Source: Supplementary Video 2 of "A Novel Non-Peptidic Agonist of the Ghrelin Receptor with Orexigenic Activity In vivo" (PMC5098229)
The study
The authors made small synthetic 2-pyrones and 2-pyridones and tested whether they act on the ghrelin receptor (GHS-R1a), in cultured cells and in mice. One compound, pyridone 8, was chosen for detailed tests; MK-0677, a known agonist of this receptor, is the reference compound.

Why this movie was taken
It belongs to the live confocal calcium imaging of cells given pyridone 8 or MK-0677. The cells appear to be human embryonic kidney (HEK293a) cells stably expressing GHS-R1a tagged with EGFP; the other line used was the mouse hypothalamic line mHypoE-N38. The caption states neither the cell line nor the compound, so which compound was added is unsure. Cells were loaded with the calcium dye Fluo-4 (brighter when calcium rises). EGFP and Fluo-4 are both green and recorded with the same settings, so they share one channel. Single panel; scale bar 30 µm. By the methods, one field was imaged for about 1 min without compound (10 s between images), then about 2 min with compound (1 s between images); no clock is printed and the moment of addition is not marked.

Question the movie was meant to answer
Does green fluorescence in these cells change after the compound is added, and if so when and in which cells?

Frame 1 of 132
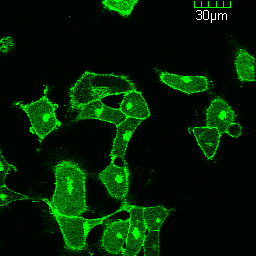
These cells are probably HEK293a cells carrying the ghrelin receptor GHS-R1a tagged with EGFP, because their plasma membranes stand out as bright outlines, sharpest where neighbours touch. Most also hold one compact bright body inside the cell, probably receptor in the Golgi or in recycling endosomes near the nucleus. In other work GHS-R1a signals and internalises even without ligand, so an internal pool is expected, although trapped dye could contribute.

The dimmer, even signal filling most cell bodies probably comes largely from Fluo-4, with some intracellular EGFP. One large cell at the top of the central cluster has a dark interior but a clear membrane outline, which suggests that it took up little dye or has low calcium.

When an agonist binds, GHS-R1a normally activates Gq and phospholipase C. The resulting IP3 opens calcium channels in the endoplasmic reticulum, and cytosolic calcium rises within seconds until pumps clear it. The experiment asks whether the added compound triggers this, which should brighten the cell interiors while the EGFP outlines stay nearly constant.

By the methods, this frame precedes addition. No cell interior outshines its own membrane, consistent with resting calcium, but one frame cannot give the calcium level or exclude spontaneous activity.

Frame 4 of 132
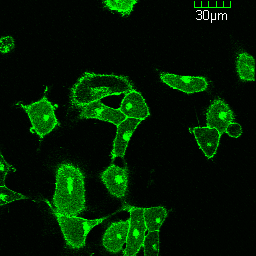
The cells remain at rest: no cell interior brightens relative to its membrane, so there is no sign that the receptor is driving a calcium release. By the methods, these frames fall in the roughly 10 s per image baseline, about 30 s in all. Any constitutive GHS-R1a signalling is therefore too weak, or too well balanced by calcium pumps, to show here, although a brief spike between images could be missed.

The receptor-bearing membranes and most of the compact internal bodies stay in place, which fits a stable pool near the nucleus. The thin extensions of the isolated cell and the strand bridging the lower cells fade, while several cell outlines narrow slightly. Because this happens across the field, the focal plane has probably drifted upward, away from the flat cell bases, rather than the cells retracting. The same drift probably explains the bright body now visible in the lowest cell of the bottom cluster, so it need not be newly internalised receptor.

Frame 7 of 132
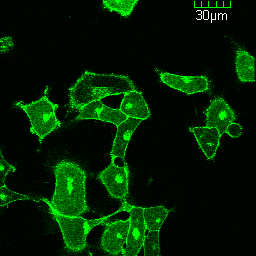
The cells are still at rest. The cytoplasm does not brighten in any consistent way across the field, so nothing yet suggests that GHS-R1a has triggered IP3-driven calcium release.

The largest change is an abrupt one at the latest image. The thin processes of the isolated cell, the strand between the lower cells and the membrane contacts around the small gap in the central chain all reappear together, and many cells show broader, sharper bases. Cells could not regrow all these structures at once within a single image interval, so the focus has most likely moved back toward the cell bases, to about the level of frame 1. The bright body in the lowest cell of the bottom cluster fades again, which supports the earlier view that it was not newly internalised receptor.

Six images at 10 s would fill a one-minute baseline, so refocusing or handling could explain the jump. Nothing in the cells shows whether any compound has been added, and a response could still be seconds away.

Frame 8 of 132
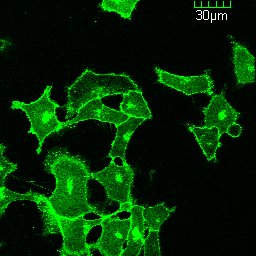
The cells still show no calcium response. Interiors shift in both directions at once: several flat cells brighten modestly, including the large top cell, the tall bottom cell and the chain cells bordering the larger gap, while others stay level or dim. A receptor-driven release would not lower some cells while raising others in step with their margins, so this is no sign that GHS-R1a is driving calcium.

What appears instead is the adherent footprint of the cells. The large cell left of the central chain shows a ruffled, granular lamella, the isolated cell joins its neighbour through a broad process, and fine fibres, probably retraction fibres or filopodia, lie near the left edge. These thin sheets hold little cytosol, so their signal is probably mostly receptor-EGFP in the membrane. Receptor activation can remodel actin in some cells, but spreading this far, in nearly every cell within one image interval, is implausible; the focal plane has probably moved closer to the glass, which also brings more membrane EGFP into the signal from flat cells.

Several perinuclear bodies look smaller or fainter, as expected if they lie above this plane, so receptor redistribution need not be involved.

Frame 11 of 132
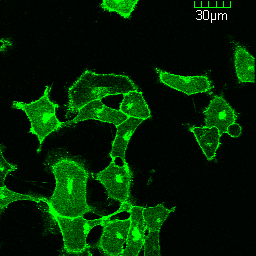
The cells still show no calcium response. Their interiors stay near the level at frame 8 or slip below it, and no cell flashes or passes a wave to its neighbours, so if the compound is already present, GHS-R1a has not yet driven a visible IP3-dependent release.

The cells' thin adherent margins fade step by step from frame 8 to 11. The ruffled lamella of the large cell, the sheet beside the lower-left junction and the broad process of the isolated cell all dim, while the cell bodies behind them keep their outlines. Gq-coupled receptors can drive actomyosin contraction in other cells, but here the fading spans unconnected cells and comes without a calcium rise. The focal plane has more likely moved back up from the glass. Several perinuclear bodies look more compact or brighter, as expected if they lie higher in the cell, so this is not evidence of receptor internalisation.

Because focus is still shifting, none of these images yet gives a stable resting level against which to judge a later calcium rise.

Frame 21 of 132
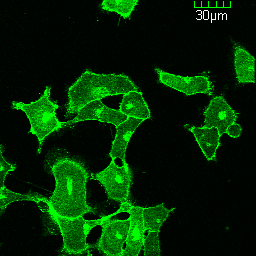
A cytosolic calcium rise begins here, after cells stayed at rest through frame 19. The large cell at the top of the central chain responds first: from frame 20 it fills from its perinuclear region to its edges, about three quarters above its resting signal by frame 21, while its receptor-EGFP outline barely changes. The small round body beside the triangular cell doubles. The oval and tall cells of the bottom cluster, the upper left-edge cell, the chain cell just above the small gap and the elongated upper-right cell gain roughly 15 to 25%, and the isolated cell, the triangular cell and the central cell below the small gap about 10%. The two chain cells bordering the larger gap do not change. Interior brightening inside steady membranes is what Fluo-4 would report if GHS-R1a had started IP3-driven release from the endoplasmic reticulum.

Focus is unlikely to be the cause. It jumped once more toward the glass at frame 13, without a calcium response, and then settled. The cells also change much less per image from there, so the 1 s series probably starts at frame 13.

Loose fragments beside the chain and at the left margin both vanish between frames 19 and 20, so fluid has moved. Compound may therefore reach the cells near frame 20, only a second or so before the first rise.

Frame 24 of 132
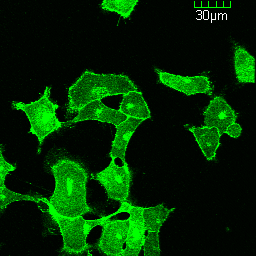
The cytosolic calcium rise persists and spreads to nearly every cell within about four images, probably about 4 s, which makes a real response, probably GHS-R1a driving IP3-dependent release, more likely than the flicker frame 21 could not exclude. The left-edge cell has doubled its resting signal, and the oval, tall and lower-left cells of the bottom group, the chain cell just above the small gap and the central cell below it stand roughly 45 to 60% above rest. The isolated cell, the large cell left of the chain and the two upper-right cells have gained more than a third. Their interiors gain on their perinuclear bodies, which stand out less, while membrane outlines hold steady, so a focus shift explains this poorly.

The response is uneven. The large top cell reaches its peak near frame 23, the triangular cell is still climbing, and the two chain cells bordering the larger gap barely change although their neighbour in the chain responds clearly. Responders include cells without visible contacts and start almost together, so a shared stimulus in the medium fits better than a wave passed between neighbours. Differences in receptor number, store filling or dye loading could set each cell's timing and size. Spontaneous activity remains possible, since the moment of addition is unmarked.

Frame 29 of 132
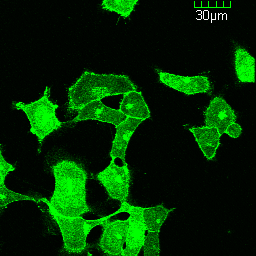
The calcium response deepens, and the large cell left of the chain becomes one of its strongest responders, going from about a third above its resting signal at frame 24 to more than four fifths above it. Fluo-4 signal climbs through its whole interior over about five images, probably around 5 s, until cytosol nearly matches the perinuclear body and masks it. The rise is graded, with no resolved wave front, which would fit IP3 accumulating until many endoplasmic reticulum channels open together; a fast wave could still be missed.

The isolated cell, the tall bottom cell, the triangular cell and the cell at the far upper right also keep rising, while the central cell below the gap nears a plateau. The chain cell just above that gap is now about 70% above rest, yet the two cells it touches, bordering the larger gap, change little, so responsiveness differs between touching neighbours. The large top cell and the small round body beside the triangular cell are already slipping from their peaks.

Cell edges turn jagged only at frame 27, so the dish probably shook during that scan, perhaps from handling. The rise was already under way, so this disturbance did not start it. Dimming of thin margins suggests minor focus drift, but that cannot easily explain such selective brightening.

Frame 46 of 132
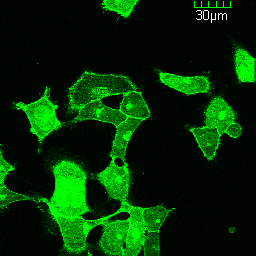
The calcium response has stopped rising together, and the cells now run on separate clocks. The large cell left of the chain keeps climbing until about frame 37 to 40, then holds. Its centre is saturated, so its true peak cannot be read. The rounded cell above the triangular cell fills in late, from about one and a half times to twice its resting signal. Meanwhile the earliest responders lead the decline: the large top cell has lost about half of its rise, the small round body beside the triangular cell is darkening, and the tall bottom cell fades so that its perinuclear body stands out again. The isolated cell and the central cell below the gap slip only slightly.

Decline in some cells while another rises argues against bleaching or focus drift as the main cause. Pumps such as SERCA and PMCA are probably overtaking release as stores empty or IP3 falls. Sustained cells may still be releasing calcium or drawing on store-operated entry. At roughly 1 s per image this spans about 17 s.

Receptor-EGFP outlines stay steady, so no gross internalisation is visible. The two chain cells bordering the larger gap remain largely unresponsive, whereas the chain cell just above the small gap stays raised.

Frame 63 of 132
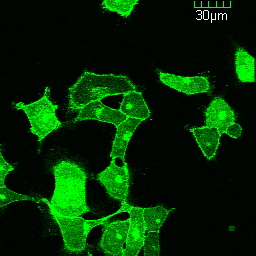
The calcium response has moved into slow recovery, and the strongest responder now joins it. The large cell left of the chain loses part of the saturation through its centre over roughly 17 s and turns grainy, so calcium is probably falling from a peak that the recording had clipped. The tall bottom cell and the central cell below the gap decline further, the small round body and the large top cell continue to darken, and the isolated cell and the two upper-right cells dim slightly. The rounded cell above the triangular cell is the exception: it completes its late rise and reaches its highest level, about twice rest, near frame 58. No new cell fires and none oscillates.

Clearance by SERCA and PMCA probably exceeds release and entry by only a little, because the decline is gradual and many responders remain well filled. Receptor desensitisation may be lowering IP3, but the frames cannot show this. The two unresponsive chain cells and the receptor-EGFP outlines change little, so bleaching is probably a minor contributor. Perinuclear bodies stand out more chiefly because the cytosol around them dims, so they are not evidence of newly internalised receptor.

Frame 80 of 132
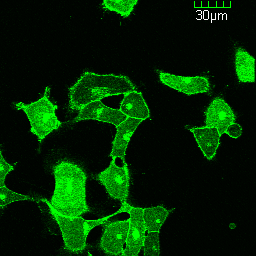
The cells continue their slow calcium recovery, without a second release. The large cell left of the chain falls clearly: over about 17 s its cytosol dims gradually, leaving a compact bright core that probably marks the perinuclear body its calcium signal had masked. The tall bottom cell and the large top cell are back near their resting signal. The isolated cell and the two upper-right cells decline slightly, yet stay well filled, as does the late-filling rounded cell. This long tail fits SERCA and PMCA clearance only modestly outpacing residual release or store-operated entry. Dye buffering could also slow the apparent decay. The two unresponsive chain cells now lie roughly 5 to 15% below their own resting signal, so focus drift or bleaching adds a little to the fall.

The small round body beside the triangular cell is dark inside again, while its membrane rim remains. It has dimmed smoothly ever since its early peak, and its rim has barely faded, so falling calcium in a small compartment explains this better than a change of focus.

Receptor-EGFP outlines and perinuclear bodies keep their positions, so gross internalisation is still not visible.

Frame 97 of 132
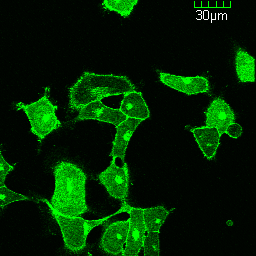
The cells are still clearing calcium slowly, with no second release, oscillation or newly recruited cell over roughly 17 s. The large cell left of the chain again loses the most: its cytosol dims in small steps while its elongated bright core stays put and stands out more, which supports reading that core as perinuclear receptor or membrane rather than a local calcium hotspot. The isolated cell, the elongated upper-right cell and the central cell below the gap dim slightly, the large top cell's interior looks a little darker, and the small round body continues its smooth return toward rest.

The strongest responder remains about 60% above rest and the late-filling rounded cell nearly twice rest, so residual release or store-operated entry probably still offsets much of the SERCA and PMCA clearance. Part of the fall is not calcium, however: the two unresponsive chain cells are now roughly 10 to 20% below their own resting signal and thin margins have faded, as expected if the focal plane is slowly rising from the glass, with some bleaching. Receptor-EGFP outlines persist, without visible gross internalisation.

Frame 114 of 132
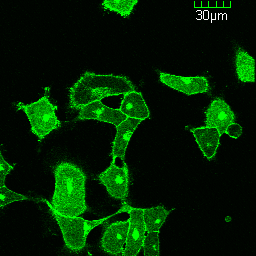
The cells are still slowly clearing calcium, and the strongest responder is now dim enough for its receptor-EGFP to show again. In the large cell left of the chain, the cytosol loses signal in small steps over roughly 17 s, to about 40% above rest. Its elongated core stays bright and in place, and a thin membrane rim begins to stand out along its upper end and sides. Bleaching of EGFP would tend to fade rim and core along with the interior, so falling Fluo-4 signal explains this contrast better, although the two fluorophores can bleach at different rates.

Most other responders also slip by about a tenth of their resting signal, including the isolated cell, the left-edge cell, the far upper-right cell and the late-filling rounded cell, which still stays high. The two unresponsive chain cells fall only slightly more. No cell fires again, so SERCA and PMCA probably still only slightly outpace residual release or store-operated entry. The perinuclear bodies do not multiply or move, so receptor internalisation remains undetected, though they are saturated and small endosomes could escape notice at this resolution.

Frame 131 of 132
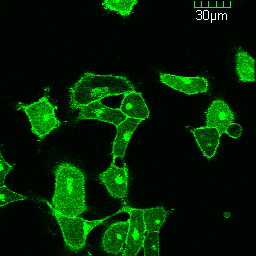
The cells reach nearly the end of the recording still recovering, without a second release. In the large cell left of the chain, cytosolic signal falls a little further over about 17 s, while the elongated core stays in place and the receptor-EGFP rim stands out a little more. The isolated cell also dims slightly, and the large top cell's interior darkens around its perinuclear region. The strand beside the isolated cell and the fringe of the rounded cell fade too. With thin margins gone, the field again looks like frames 1 to 6, so the focal plane has probably drifted back to that level and those frames are the fairest resting reference.

Against them, the two unresponsive chain cells are only some 5 to 10% lower, so bleaching is modest. The rounded cell is still about 60% above its early level, the far upper-right cell about 50%, the isolated cell about a third and the large left cell about a fifth. Clearance is therefore slow in some cells more than 100 s after the first rise, perhaps offset by store-operated entry.

Overall, the cells show one staggered, uneven calcium rise without visible receptor internalisation. That fits GHS-R1a agonism, but with neither the compound nor its addition marked and no receptor-blocked control here, this movie cannot prove it.

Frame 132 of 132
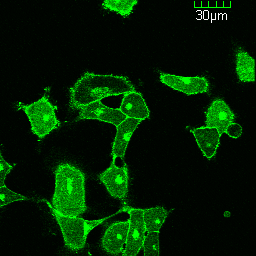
The cells do not visibly change over this last interval, probably about 1 s, so the recording ends with calcium still being cleared slowly. The large cell left of the chain keeps cytosolic signal around its perinuclear core, and small differences at its rim are no larger than those between other neighbouring images. No cell fires again, and the perinuclear bodies stay in place.

Because the rounded cell, the far upper-right cell, the isolated cell and the large left cell have not returned to their early levels, the movie does not show how long the response lasts, or whether residual release, store-operated entry or slow pumping sustains it.

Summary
GHS-R1a normally couples to Gq: phospholipase C makes IP3, the endoplasmic reticulum releases calcium, and Fluo-4 brightens the cytosol. Receptor-EGFP instead outlines membranes and probably a perinuclear pool. At rest (frames 1 to 19), the cells changed mainly through focus shifts, at frames 7 to 8 and again at 13. The slower change per image from frame 13, with 120 images (2 min) left, suggests that the 1 s series starts there. Calcium rose first in the large top cell at frame 20, and nearly all responders had joined by frame 24. The large top cell peaked near frame 23 and the small round body near 25 to 26, most others near 26 to 39; the rounded cell above the triangular one peaked only near 58. The large cell left of the chain held its clipped maximum from about frames 37 to 46. Recovery, probably through SERCA and PMCA pumps, then continued for about 85 s. Part of the late dimming is focus drift: the final images match the focus of frames 1 to 6. Against those, the rounded cell ends about 60% raised, the far upper-right cell 50%, the isolated cell 30% and the large left cell 20%. No second release or gross receptor internalisation appeared, though perinuclear bodies are clipped.

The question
Partly answered. Fluorescence clearly rises after a quiet period: compare frame 19 with frame 29, with onset at frames 20 to 24. Almost every cell responds: the large left, isolated, left-edge, upper-right, triangular, rounded and large top cells, the chain cells just above and below the small gap, and the tall, oval and lower-left bottom cells. Only the two chain cells bordering the larger gap, and the bright cell at the top margin, barely change. Interiors brighten inside steady outlines while focus is stable, so Fluo-4 calcium explains this better than EGFP or focus. Addition is unmarked, but loose fragments vanish between frames 19 and 20, so compound probably arrived then, giving a delay of only about 1 to 4 s. Without vehicle or antagonist controls the movie cannot prove GHS-R1a activation; in related work, agonist candidates also gave a small rise in HEK293a cells lacking the transfected receptor (PMC6032407).

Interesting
Touching cells respond differently although all show receptor-EGFP outlines: one chain cell gains about 70% while the two it touches gain about 10 to 15% at most. Surface receptor alone may not set sensitivity; dye loading, Gq or store content could. I am confident of the difference, unsure of its cause. Test with a red ratiometric calcium indicator, per-cell surface receptor measurement, and ionomycin at the end to check dye responsiveness.

Timing differs: the large top cell loses half its rise by about frame 42 and the tall bottom cell by about 51, whereas the rounded cell fills late and stays high. Sustained entry, slower pumping or slower receptor desensitisation could explain this. I am fairly sure of the timing, less sure of levels because of clipping and focus drift. Test in calcium-free medium, with store-operated entry blockers, at lower gain and with locked focus.

The small round body beside the triangular cell rises about fourfold, peaks at frames 25 to 26 and decays smoothly inside a nearly steady rim. It is probably a bleb or small cell with its own calcium signal: the rounded cell it touches is still filling while it empties, so the two do not share one signal freely. I am fairly sure of the calcium reading, unsure what the body is. Test with z-stacks, a membrane dye and photobleaching to check cytosolic continuity.

